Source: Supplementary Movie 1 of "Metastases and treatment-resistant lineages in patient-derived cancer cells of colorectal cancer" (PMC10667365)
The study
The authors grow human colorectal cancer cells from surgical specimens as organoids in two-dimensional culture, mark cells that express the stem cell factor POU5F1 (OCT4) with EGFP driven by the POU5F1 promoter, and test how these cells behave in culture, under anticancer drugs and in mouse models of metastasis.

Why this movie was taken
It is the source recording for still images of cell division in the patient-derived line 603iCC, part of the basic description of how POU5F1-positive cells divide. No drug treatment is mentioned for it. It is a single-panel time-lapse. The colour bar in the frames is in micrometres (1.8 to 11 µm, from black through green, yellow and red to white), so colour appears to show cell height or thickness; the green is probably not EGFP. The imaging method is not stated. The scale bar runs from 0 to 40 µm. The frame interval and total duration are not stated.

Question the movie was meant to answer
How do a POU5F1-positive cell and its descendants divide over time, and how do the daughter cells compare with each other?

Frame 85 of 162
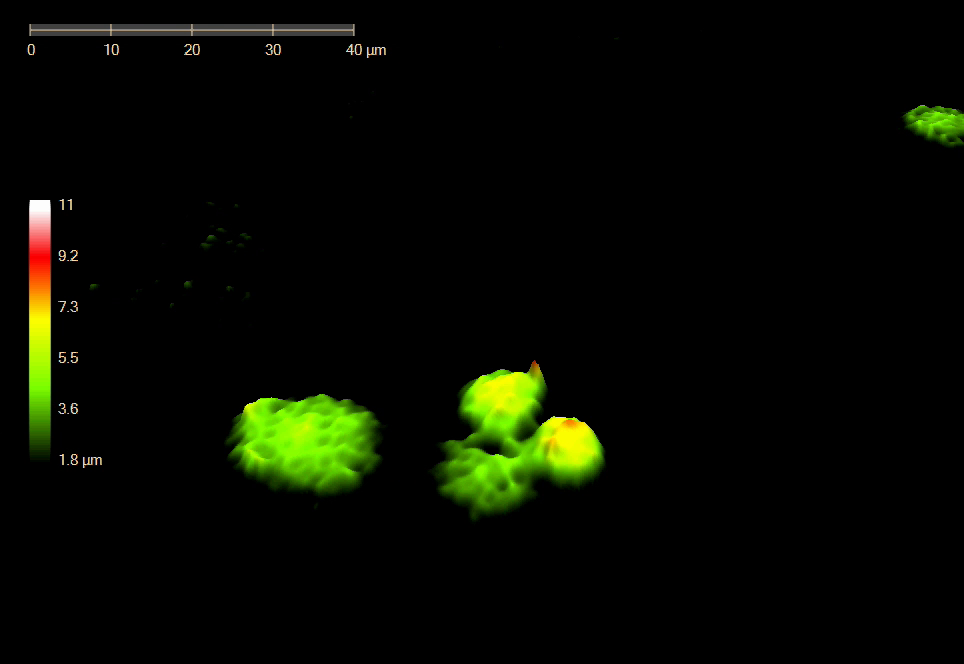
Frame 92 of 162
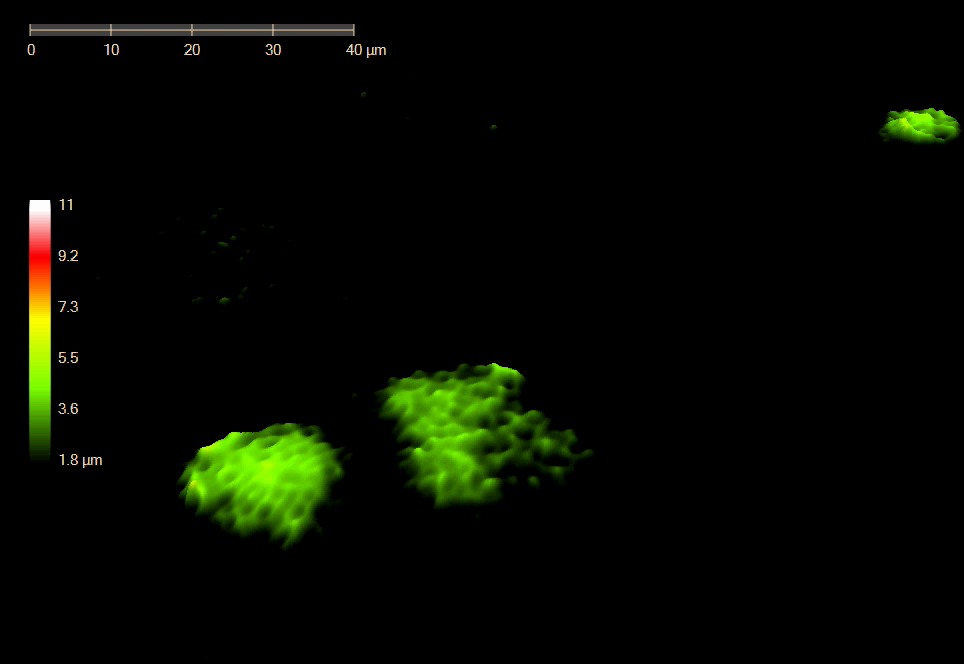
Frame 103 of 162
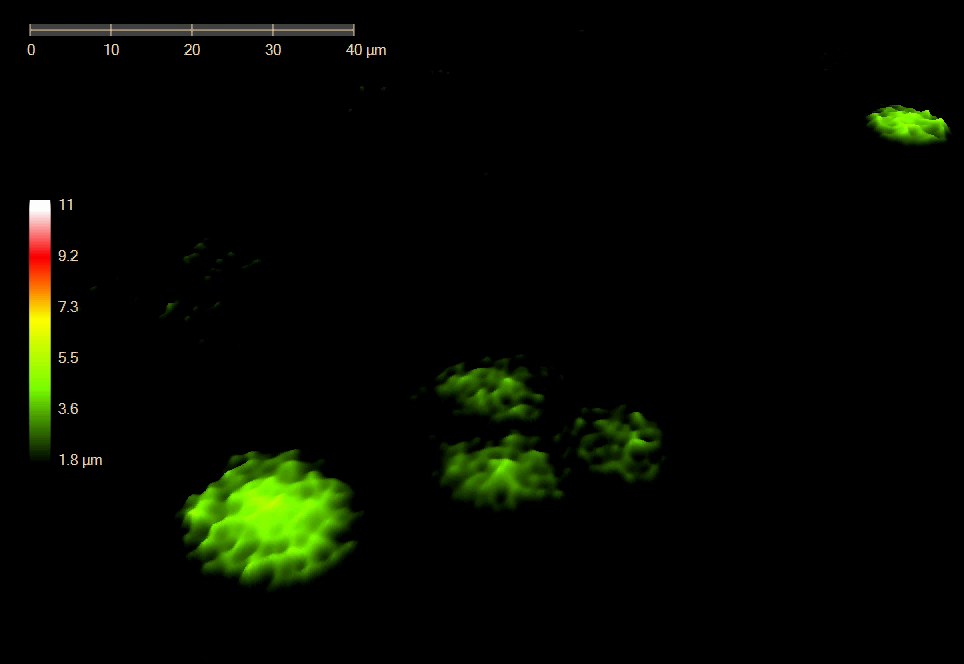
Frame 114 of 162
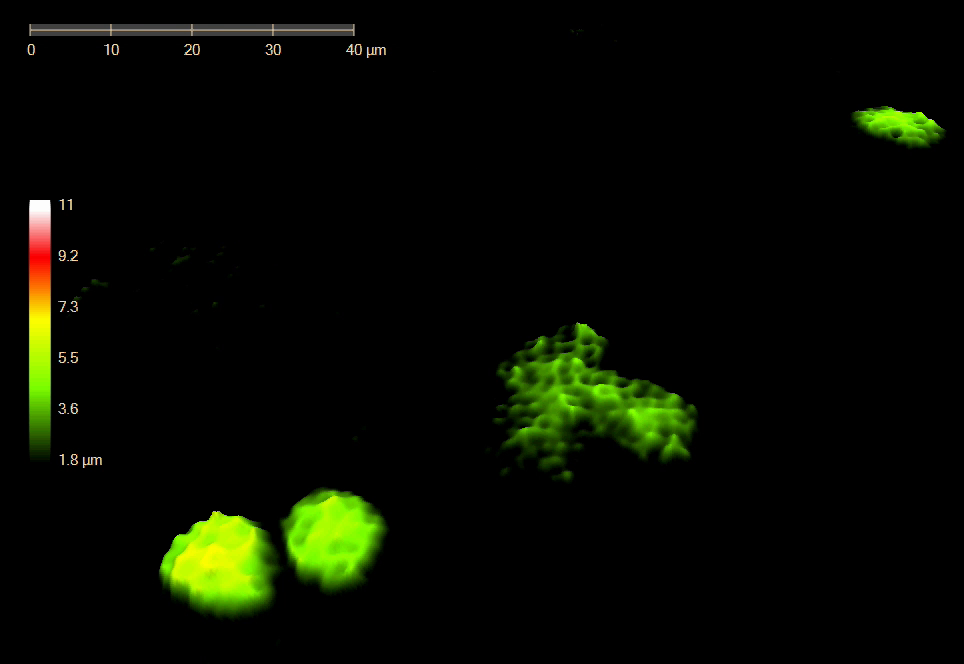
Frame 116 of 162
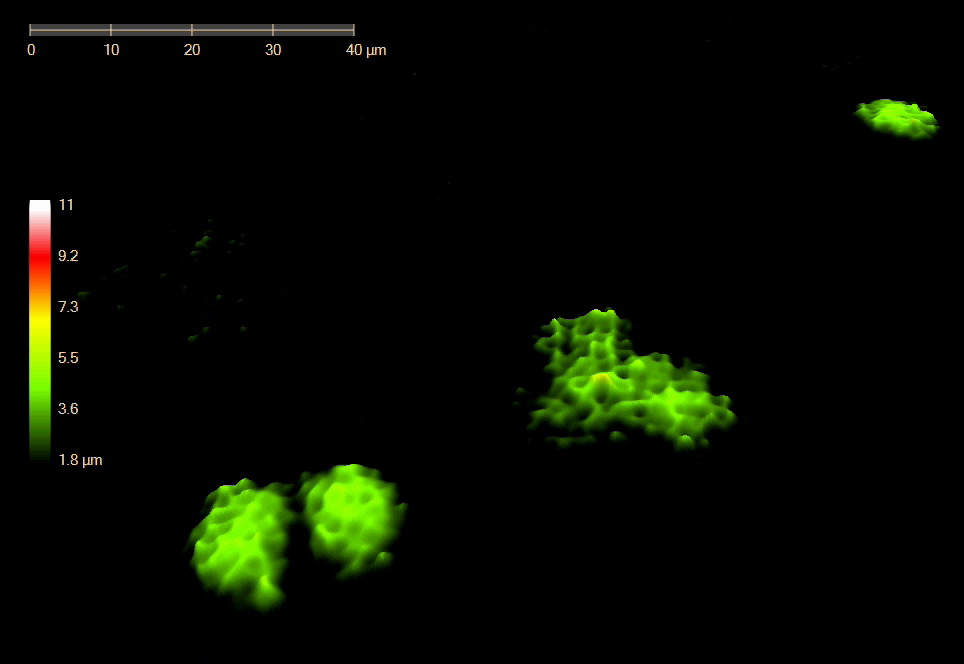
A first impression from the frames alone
One descendant never rounds while its close relatives divide on schedule. Seen: this cell is low at frame 85, nearly isolated and thin at frame 125, and still a low skirt at frames 139-140 while both neighbours divide. No rounding of it is seen by frame 162. Inference: it has spent at least about 77 frames without dividing, or about 98 if born at frame 64, against 49-55 for most cycles here. It could be quiescent, checkpoint-arrested, chromosomally imbalanced or simply slow. Slow-cycling cells matter to the study because quiescence is linked to drug tolerance in other tumours. Its identity is less certain after frame 144, when its outline is hidden.

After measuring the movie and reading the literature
One cancer cell waits while its relatives divide
In this film of one small family of colorectal cancer cells, one of three neighbouring cells stays undivided to the end while the other two divide together, but other cells in the film waited about as long, the authors already mark this cell in their figure, and its origin is unclear.

Two things cannot be tested in this movie: what the quiet cell came from, which needs nuclei or membranes, and whether it is slow, quiescent or arrested, which needs a cycle marker or a longer film. One test that could be run, comparing sizes of supposed sisters, went against the usual reading.

What is seen is simple. A founder cell divides at frame 9; one daughter divides at 63-64; a mound of the other daughter plus a perched newborn resolves into three cells at 84. Of those 3 cells, 2 round up at 137-139 and 1 does not round by 162, in the only movie. Counting tall (red or white) pixels over the cluster needs no tracking: at most 54 in any frame from 86 to 136, thousands at 137-139, 18-73 at 144-162. By position the quiet one is the lobe that spread first at 85, though a swap is possible at 114-122 or 130-136.

The claim that it is unusually slow does not hold. Among 6 other cells, 4 took 49-55 frames, 1 took 75 and 1, at the edge and partly out of view until 92, at least about 81. A wait of 77 frames fits that spread. A wait of 98 would need birth at 64 and is cut off by the end of the film.

Birth at 64 is itself in doubt. The authors' reading is that the newborn sat on its neighbour, which then divided in two beside it. Perching is seen directly and recurs; the quiet cell is flat at 85 while the others are tall; those two later divide together. But frame 82 is one dome, and frame 84 shows three lobes joined by a Y-shaped bridge. The quiet cell is 4.5 times smaller in footprint than its supposed sister at 106, while clear sister pairs differ 1.1- to 1.5-fold, and it matches the other two. A three-way division of a merged mound is about as likely as the bystander. Touching lobes and a tilted rendering could mimic it.

The authors follow this very cell: one purple arrowhead in Fig. 3h marks it to the end while blue goes from two to four, and the tree keeps it as self-renewing. Fusion leading to multipolar division, differing sister decisions and quiescent colorectal cells are known. What remains is a caution about one branch of one published lineage.

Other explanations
1. True quiescence or checkpoint arrest (about 25%, compatible with A or B). For: no rounding for 77-98 frames. Against: one censored cell, no marker, and 2 of 6 other cells waited 75 and at least about 81 frames and then divided.
2. Identity swap while outlines merged, 114-122 and 130-136 (about 10%). It changes which cell waited, not that 1 of 3 did. Relative positions are preserved.
3. Missed or masked mitosis (under 5%). All frames are kept and the cluster stays at or below 54 red pixels in 86-136 and 73 in 144-162. Partial cover after 140 is the weak point.
4. Rendering artefact (under 5%). The same display shows every other rounding clearly. It could, however, make touching lobes look bridged at 84.
5. Crowding or cover by neighbours delaying spreading and growth of a bystander, so explaining its small size (untested; part of B).

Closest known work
Nearest, opened: PMC10667365 (source), which labels this very cell in Fig. 3h and reports long division times for POU5F1-positive cells. Left as new: only the measured wait, and the doubt about whether frame 84 is a two-way or three-way split.
PMC8703172 (opened, passages): daughters of one mitosis make different proliferation-quiescence decisions in 3T3 and prostate cancer cells, with G0/G1 reporters. Same kind of event; differs in cell type and in having markers.
PMC6947904 (opened, passages): untreated colorectal tumours contain quiescent, chemoresistant cells found by dye retention. Same cancer; a population assay.
PMC6721694 (opened, passages): heated MGC-803 and MCF-7 cells made polyploid by fusion or failed cytokinesis divide multipolarly more often than bipolarly. Same kind as origin A; differs in cell type and in using heat.
Abstracts only: PMC5667975 (slow-cycling colorectal cells), PMC5364389 (spontaneous p21 arrest), PMC4859802 (asymmetric division of colon cancer stem cells), PMC6422193 (multipolar division gives non-proliferative daughters), PMC13325660 (spontaneous multipolar mitosis that cells can survive).

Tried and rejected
Colour-to-height segmentation: good for spotting rounding, but clipping, merging and tilt prevent a volume balance. Automatic tracking of the thin cell: replaced by hand anchors with poor coverage in merged frames, so the identity-free cluster count carries the claim. The first reader's range of 49-55 frames: rejected as incomplete. My own first preference for the bystander origin at 75%: lowered after the footprint test and the enlarged frames 80-85 went against it. Footprint caveats: tilted view, a threshold that trims thin cells, nearest-seed assignment where cells touch. Conversion to hours: no frame interval found. Fig. S3 picture: could not be opened.

